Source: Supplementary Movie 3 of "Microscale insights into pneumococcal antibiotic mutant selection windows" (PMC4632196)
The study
The authors expose the bacterium Streptococcus pneumoniae to various antibiotics at growth-inhibiting concentrations and follow growth, gene expression and survival in bulk cultures and in single cells.

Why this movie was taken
It follows single cells in ciprofloxacin, a quinolone that acts on type II topoisomerases and so on DNA synthesis, at 0.68 µg/ml. This is below the study's standard "F10" dose (the dose limiting optical density increase to 10-fold in 10 h). Strain MK119 (D39 background) makes HlpA-mKate2, a DNA-associated histone-like protein fused to a red fluorescent protein. Single panel: phase contrast (grey) overlaid with mKate2 (red). Red reports DNA abundance and nucleoid shape; because existing mKate2 bleaches rapidly, strong red also indicates ongoing gene expression. Cells lie on a 10% polyacrylamide slide soaked in C+Y medium with the drug, at 37 °C. Fluorescence was taken every 20 min. The printed clock (h:min) runs from 01:00 to 21:00, counted from the start of cultivation. Scale bar 5 µm.

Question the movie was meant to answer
How do individual cells and their descendants behave over time at this dose, in growth, shape and red signal?

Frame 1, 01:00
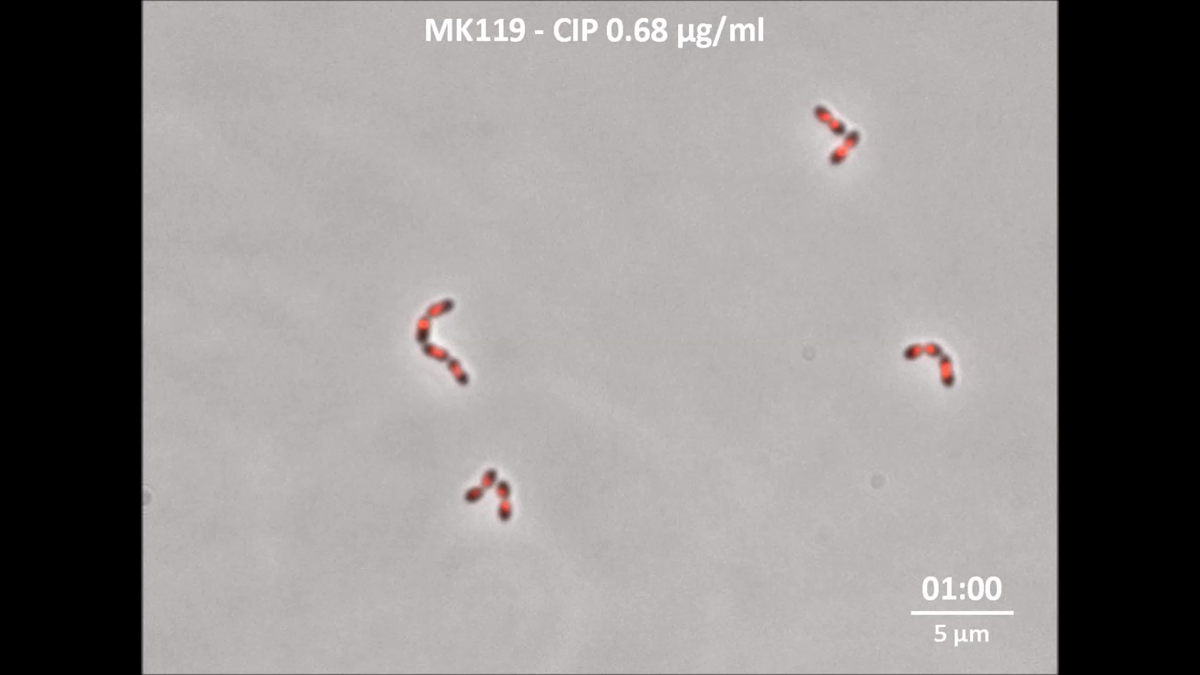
Streptococcus pneumoniae grows as ovococci that build wall and divide at midcell, and sisters often stay joined as short chains. Before each division the cell must copy its single circular chromosome and separate the copies. Gyrase relieves the positive supercoils ahead of the replication forks, and topoisomerase IV unlinks the daughter chromosomes. Ciprofloxacin traps these enzymes on cut DNA; in pneumococcus, other work points to topoisomerase IV as its preferred target. Broken or stalled chromosomes should then uncouple DNA replication from growth, and the movie asks whether cells at this lower dose stop, elongate, die or recover.

HlpA, the pneumococcal HU-like protein, coats the chromosome, so HlpA-mKate2 marks the nucleoid; because the fluorophore bleaches fast, its persistence will also report continued synthesis.

At 1 h the four small groups, of about two to four cells each, still look close to normal. The cells are short, dark and intact in phase contrast, and all carry a compact nucleoid with DNA-poor poles. Some nucleoids are two-lobed, consistent with chromosomes segregating before division. One cell in the longest chain holds its DNA toward one end, which may be a recent division or an early segregation fault; a single frame cannot tell. No filamentation or lysis is visible yet.

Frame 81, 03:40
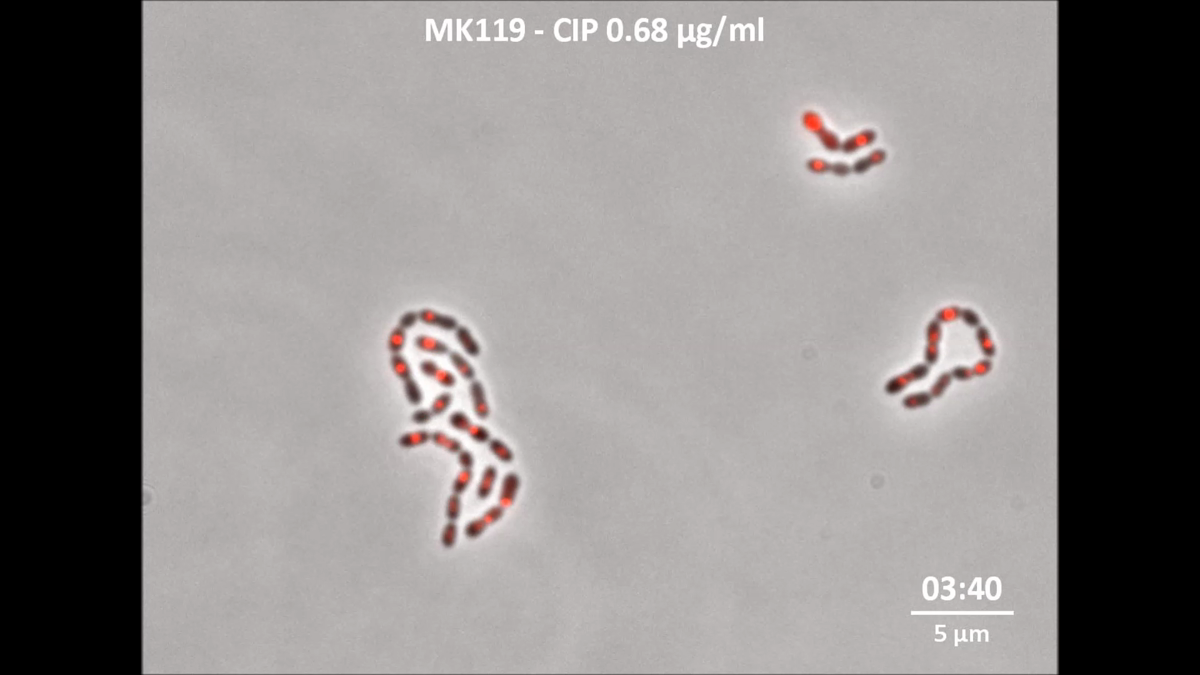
The cells keep growing and dividing in drug, but the families already diverge, and the one that slows shows the clearest faults in DNA segregation. At first all double their area in about an hour, slower than the roughly 36 min of the study's drug-free control, a different strain. The longest founder chain then falls behind: between 02:40 and 03:40 its family adds only about 15% in area, while the neighbouring family adds about 70% and the isolated chain, bent into a loop, lengthens at an intermediate pace. By 03:40 the two neighbouring families have grown from about eight cells into chains of more than twenty.

In the slowing family the nucleoids become unequal: some cells hold one small, intense HlpA-mKate2 focus, while adjacent cells have little signal and are probably DNA-poor or anucleate. The faster family still carries label in nearly every cell. Bleaching alone should dim sisters similarly, so the mosaic favours missegregation. Linked daughter chromosomes would be expected if topoisomerase IV is poisoned, but blocked replication or DNA breakage could contribute.

The uppermost group almost stops extending after about 02:20, and by 03:40 one end cell has swollen and filled with signal. This suggests continued HlpA synthesis and expansion without division. No lysis is evident.

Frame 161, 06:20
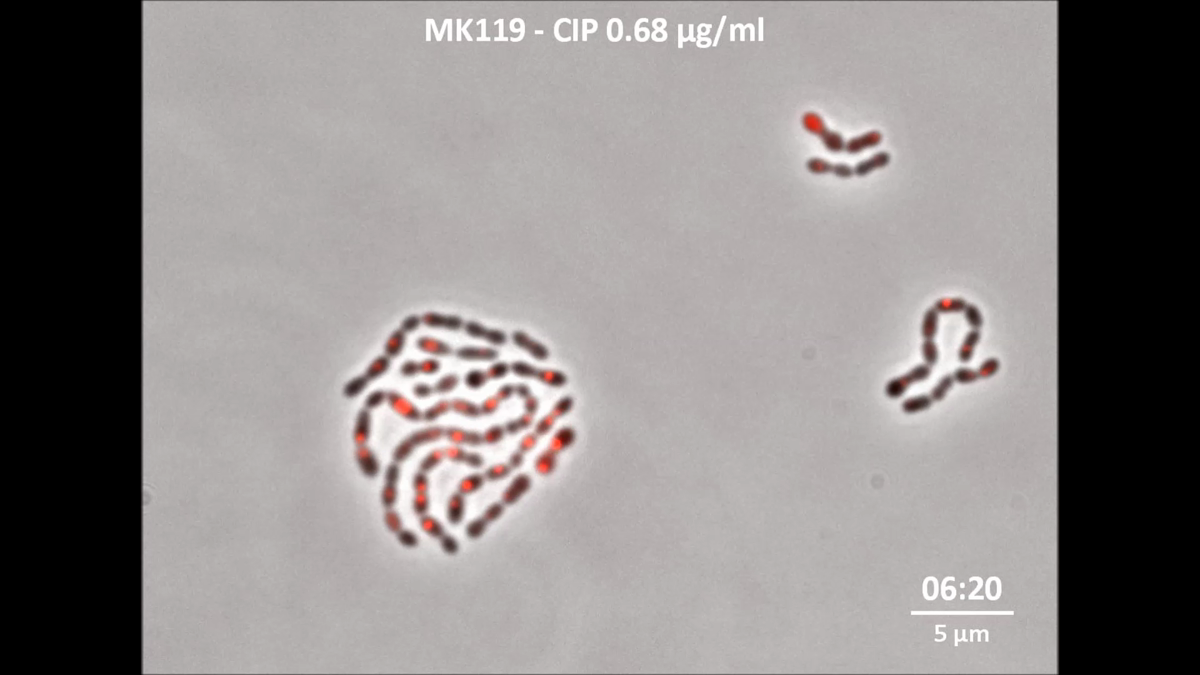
The split between lineages deepens: one family keeps dividing while its neighbours arrest under the same dose. In the large microcolony, the lower chains lengthen and fold against each other, fastest until about 05:00, so the colony nearly doubles its area from 03:40. Most of their cells carry separate HlpA-mKate2 nucleoids, so enough topoisomerase activity probably remains to replicate and often separate chromosomes. Segregation is still imperfect: some cells are dim, and a few at the colony edge are enlarged and intensely labelled, probably accumulating DNA and HlpA without timely division.

The upper chains of this colony add little length and mostly dim. The isolated looped chain also nearly stops growing after about 04:20, opens on one side by 05:20, and fades. Fading across these arrested groups suggests bleaching outpaces HlpA synthesis, so a dim cell need not be anucleate, which qualifies my earlier reading. The uppermost group stays arrested, but its swollen end cell remains bright, consistent with continued expression without division. No clear lysis is visible, so arrest does not yet prove death.

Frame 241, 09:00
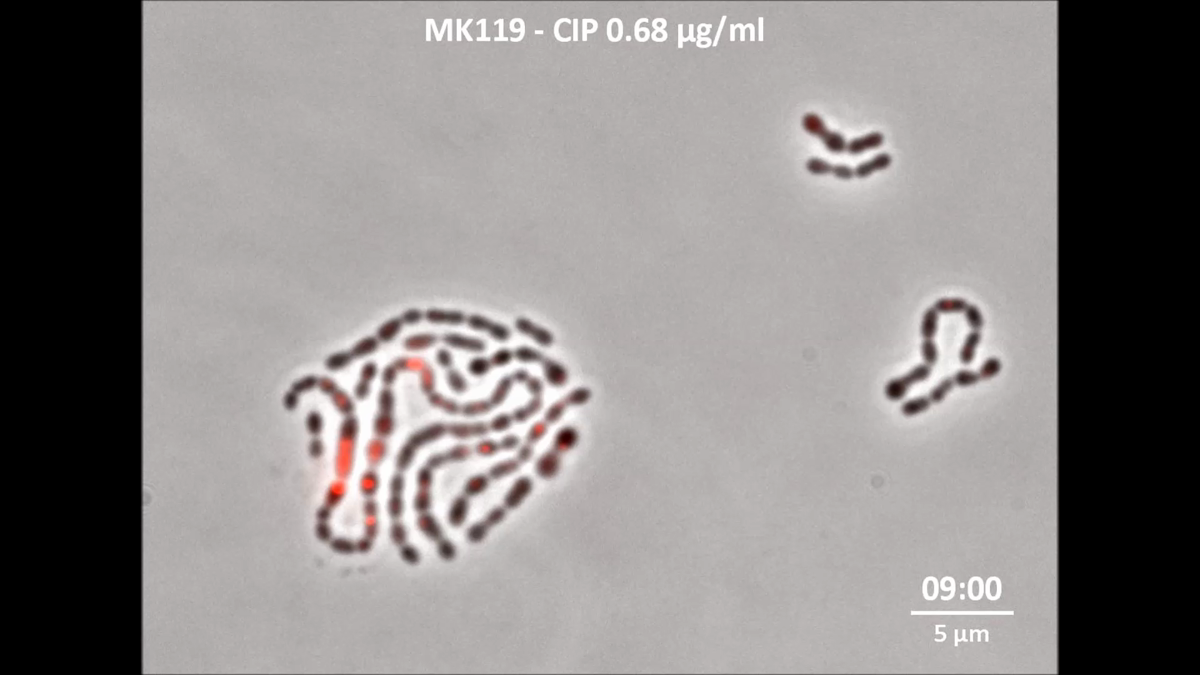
Growth narrows to essentially one stretch of one chain, and the first clear lysis strikes the end of that same chain. Between 07:00 and 07:20 the broad terminal cells vanish and leave fragments just outside the colony; the next cell pales by 08:00 and is gone by 08:20, leaving a faint haze of HlpA-mKate2. Death thus moves inward cell by cell, as expected if envelopes fail and contents escape, probably through autolysins after DNA damage. A dark pair next to the lost cells then separates from the chain by 09:00.

Behind them the chain keeps lengthening between neighbours that hardly move, so it buckles out of the colony and folds into a deep hairpin. Most of its cells stay short and septated, so division continues. One cell instead elongates without completing division and holds intense HlpA-mKate2 along its length, which indicates active synthesis and probably unresolved DNA.

The lower chains, which I described as dividing, now add little length and dim. The isolated groups keep their size and fade; the swollen end cell, bright at 06:20, also dims. In the enlarged pair at the colony edge, one cell darkens in phase as its signal falls. Most arrested cells remain intact, so their viability is unresolved.

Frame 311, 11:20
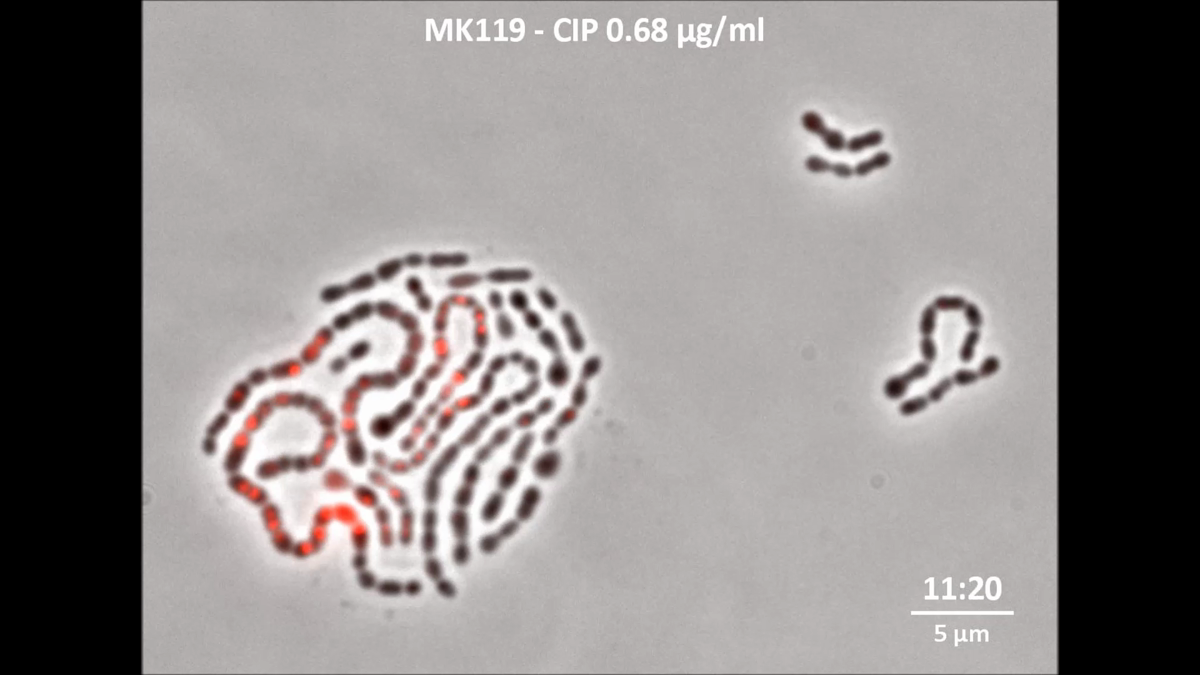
Division has recovered in two stretches of the same chain, which now generate nearly all new growth. The elongated, intensely labelled cell of the hairpin splits into several bright cells by 09:40. Its descendants extend and buckle into loops by 11:20, with mostly short cells and separate HlpA-mKate2 nucleoids. The bright bent cell deeper in the colony similarly yields a lengthening loop from about 10:00. I earlier suggested that the hairpin cell held unresolved DNA; its division shows that any block was at least partly reversible, perhaps through DNA repair. Adaptation or resistance is also possible, but this movie cannot distinguish them. A broad bright segment remains, so recovery is uneven.

The chain also begins to fragment between intact cells. The hairpin's dim limb parts near its bend by 10:00, and by 10:40 the growing stretch splits between dark cells, leaving a loop with a free inner end. Hydrolases that separate daughter cells could do this, with or without help from growth stress.

Death continues among arrested cells: the dark cell of the enlarged edge pair pales by 09:20 and is only a ghost by 09:40, and a cell in the upper chain fades similarly, leaving a break. Both isolated groups remain arrested but intact.

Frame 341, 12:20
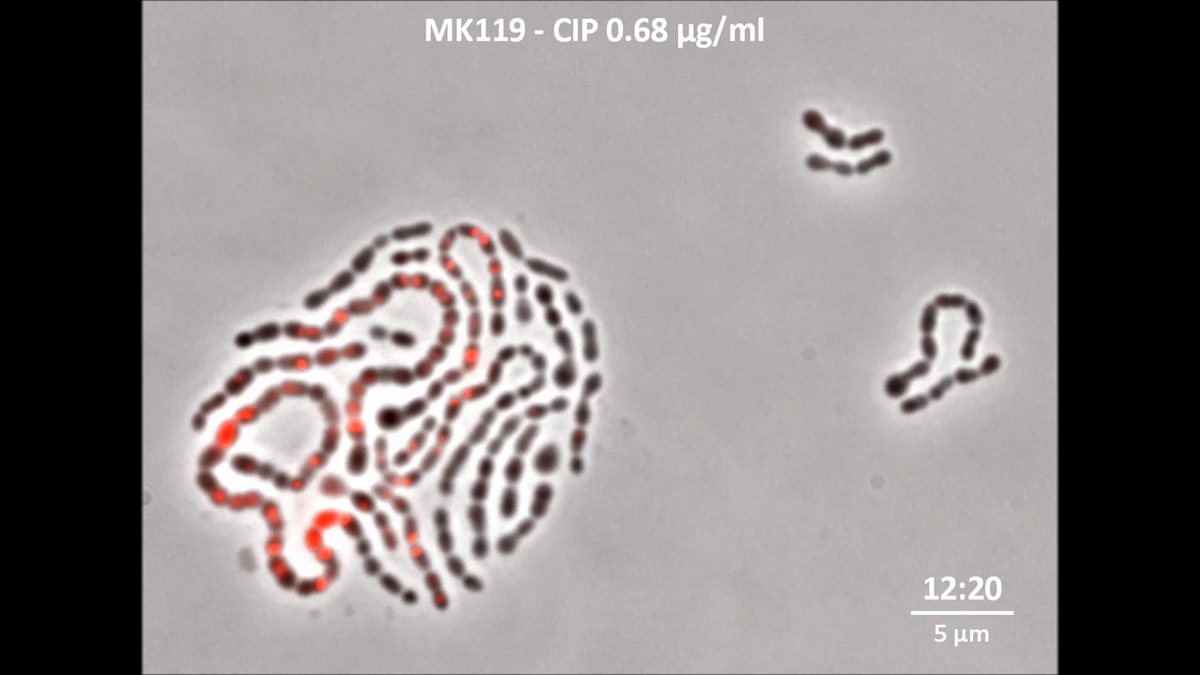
The recovering lineages keep growing and dividing at a dose that still holds their relatives arrested, and the force of their growth is reshaping the colony. The inner hairpin of slender cells lengthens until its tip reaches the colony margin, wedging apart the arrested chains there. A slender chain near the opposite edge also extends. Many of these cells carry compact, separate HlpA-mKate2 foci, consistent with replication and segregation now keeping pace with division.

Recovery does not protect every descendant. At the base of the inner hairpin, cells pale into a diffuse HlpA-mKate2 haze by 11:40, and the bright cell beside them is gone by 12:00. This fits lysis, and it cuts the hairpin's limb from the slender chain below.

The outer growing chain breaks by 11:40 without such residue, and its two free ends then slide past each other. Cell-wall hydrolases probably opened that junction, perhaps helped by growth-generated stress. A dim chain also splits by 12:20, probably passively.

The broad bright segment bends and widens without clearly resolving, and a cell in the outer loop swells and brightens, suggesting a new division delay with continued HlpA synthesis. The isolated groups stay arrested and intact.

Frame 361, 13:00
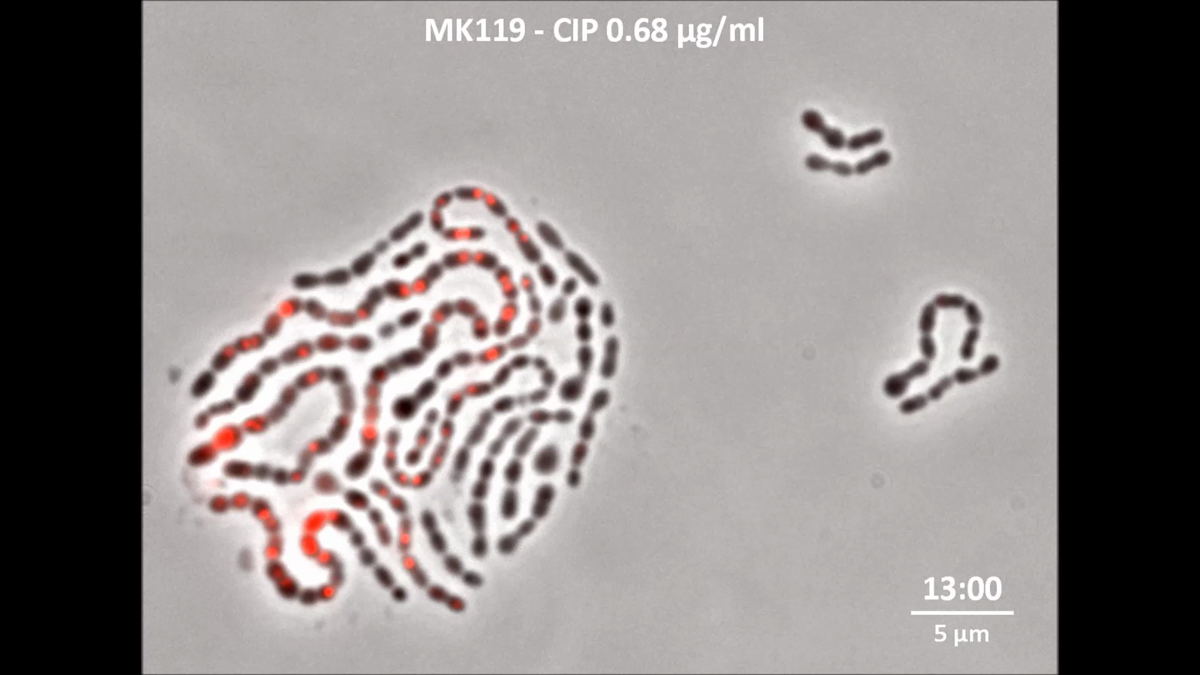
The recovering chains keep growing against resisting neighbours, and they now part at their bends. Between 12:40 and 13:00 the slender inner hairpin separates, leaving a free end curled into a hook, and the thicker arching chain beside it breaks at its turn, its inner end folding back. Growth-driven buckling may have helped hydrolases open these junctions. Chain splitting is also normal in pneumococcus, where the glucosaminidase LytB separates daughter cells (PMC4633669), so the stress contribution is a guess. Cells on both sides of the breaks stay dark with distinct HlpA-mKate2 nucleoids, so these breaks fragment the chain without obvious killing.

Other gaps probably do reflect death. The dark terminal cell of the arching chain pales by 12:40 and is lost by 13:00, and a cell at the end of one arrested chain also fades. The outer chain parts beside its swollen bright cell, where a pale residue suggests lysis. Some cells are therefore still being lost within recovering lineages.

The broad bright segment stays intensely labelled but looks more lobed, perhaps starting to divide. The isolated groups remain arrested.

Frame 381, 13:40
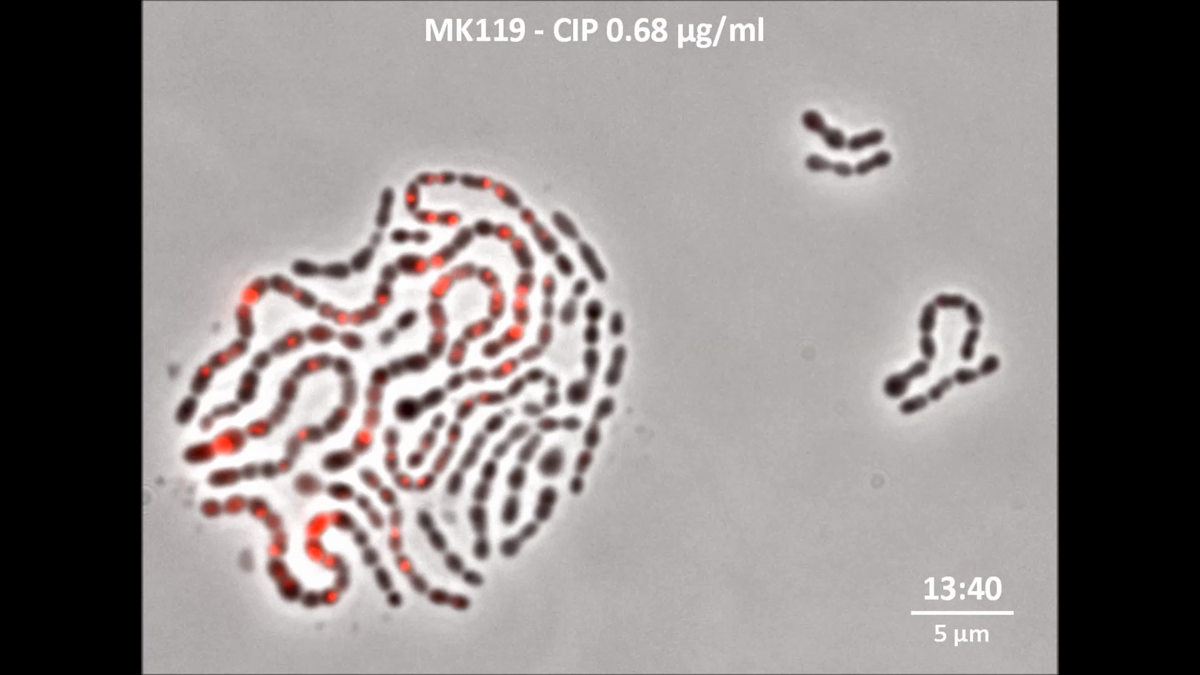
The fastest-growing lineage keeps copying and partitioning its chromosomes while adding wall. The inner piece of the recently broken arching chain roughly doubles its curved length, growing from a short hook into a nearly closed loop by 13:40. Its cells stay short and dark and carry renewed HlpA-mKate2 signal, so the break did not stop synthesis. At the tip of the hooked slender chain, one intense focus becomes two separate foci by 13:20 that remain separate at 13:40, consistent with nucleoid segregation in ciprofloxacin. Adequate topoisomerase IV activity probably survives here, whether through repair, adaptation or mutation.

Arrested relatives respond only mechanically: the outer arrested chain bends sharply at a thin, pale junction as the expanding hook and arch press on it, and the adjacent arrested pair rotates.

Recovery still varies. The swollen bright cells and the broad bright segment remain labelled without clear resolution, so my suggestion that the segment was starting to divide is not yet supported. The isolated groups stay arrested and intact.

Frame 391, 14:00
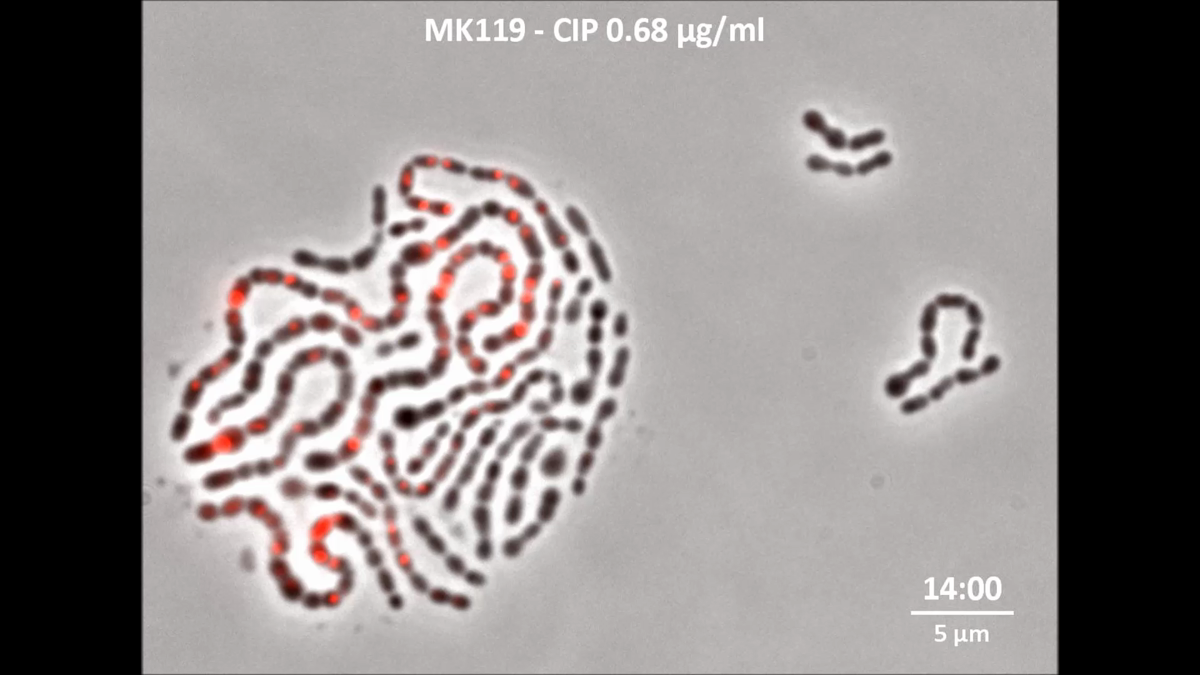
The fastest lineage keeps converting wall synthesis and division into chain length, and because it is confined, that length goes into new curvature. The inner loop does not close: it enlarges and its free end, meeting neighbouring chains, doubles back into a second bend by 14:00. Its cells remain short and septated, and several HlpA-mKate2 foci brighten along the loop. This suggests that synthesis is outpacing bleaching and that chromosome copying probably continues, though brighter signal alone cannot prove it.

Growth pressure is transmitted outward. The slender hooked chain moves away from the colony centre with its two tip foci still separate, and the outer growing chain bows further out. Arrested neighbours are carried passively: the bent outer chain folds more sharply at its pale junction, and a dim pair inside the colony rotates.

The swollen bright cells and the broad bright segment persist without clear division, so active expression still does not guarantee recovery. The isolated groups are unchanged, and no new lysis is clear.

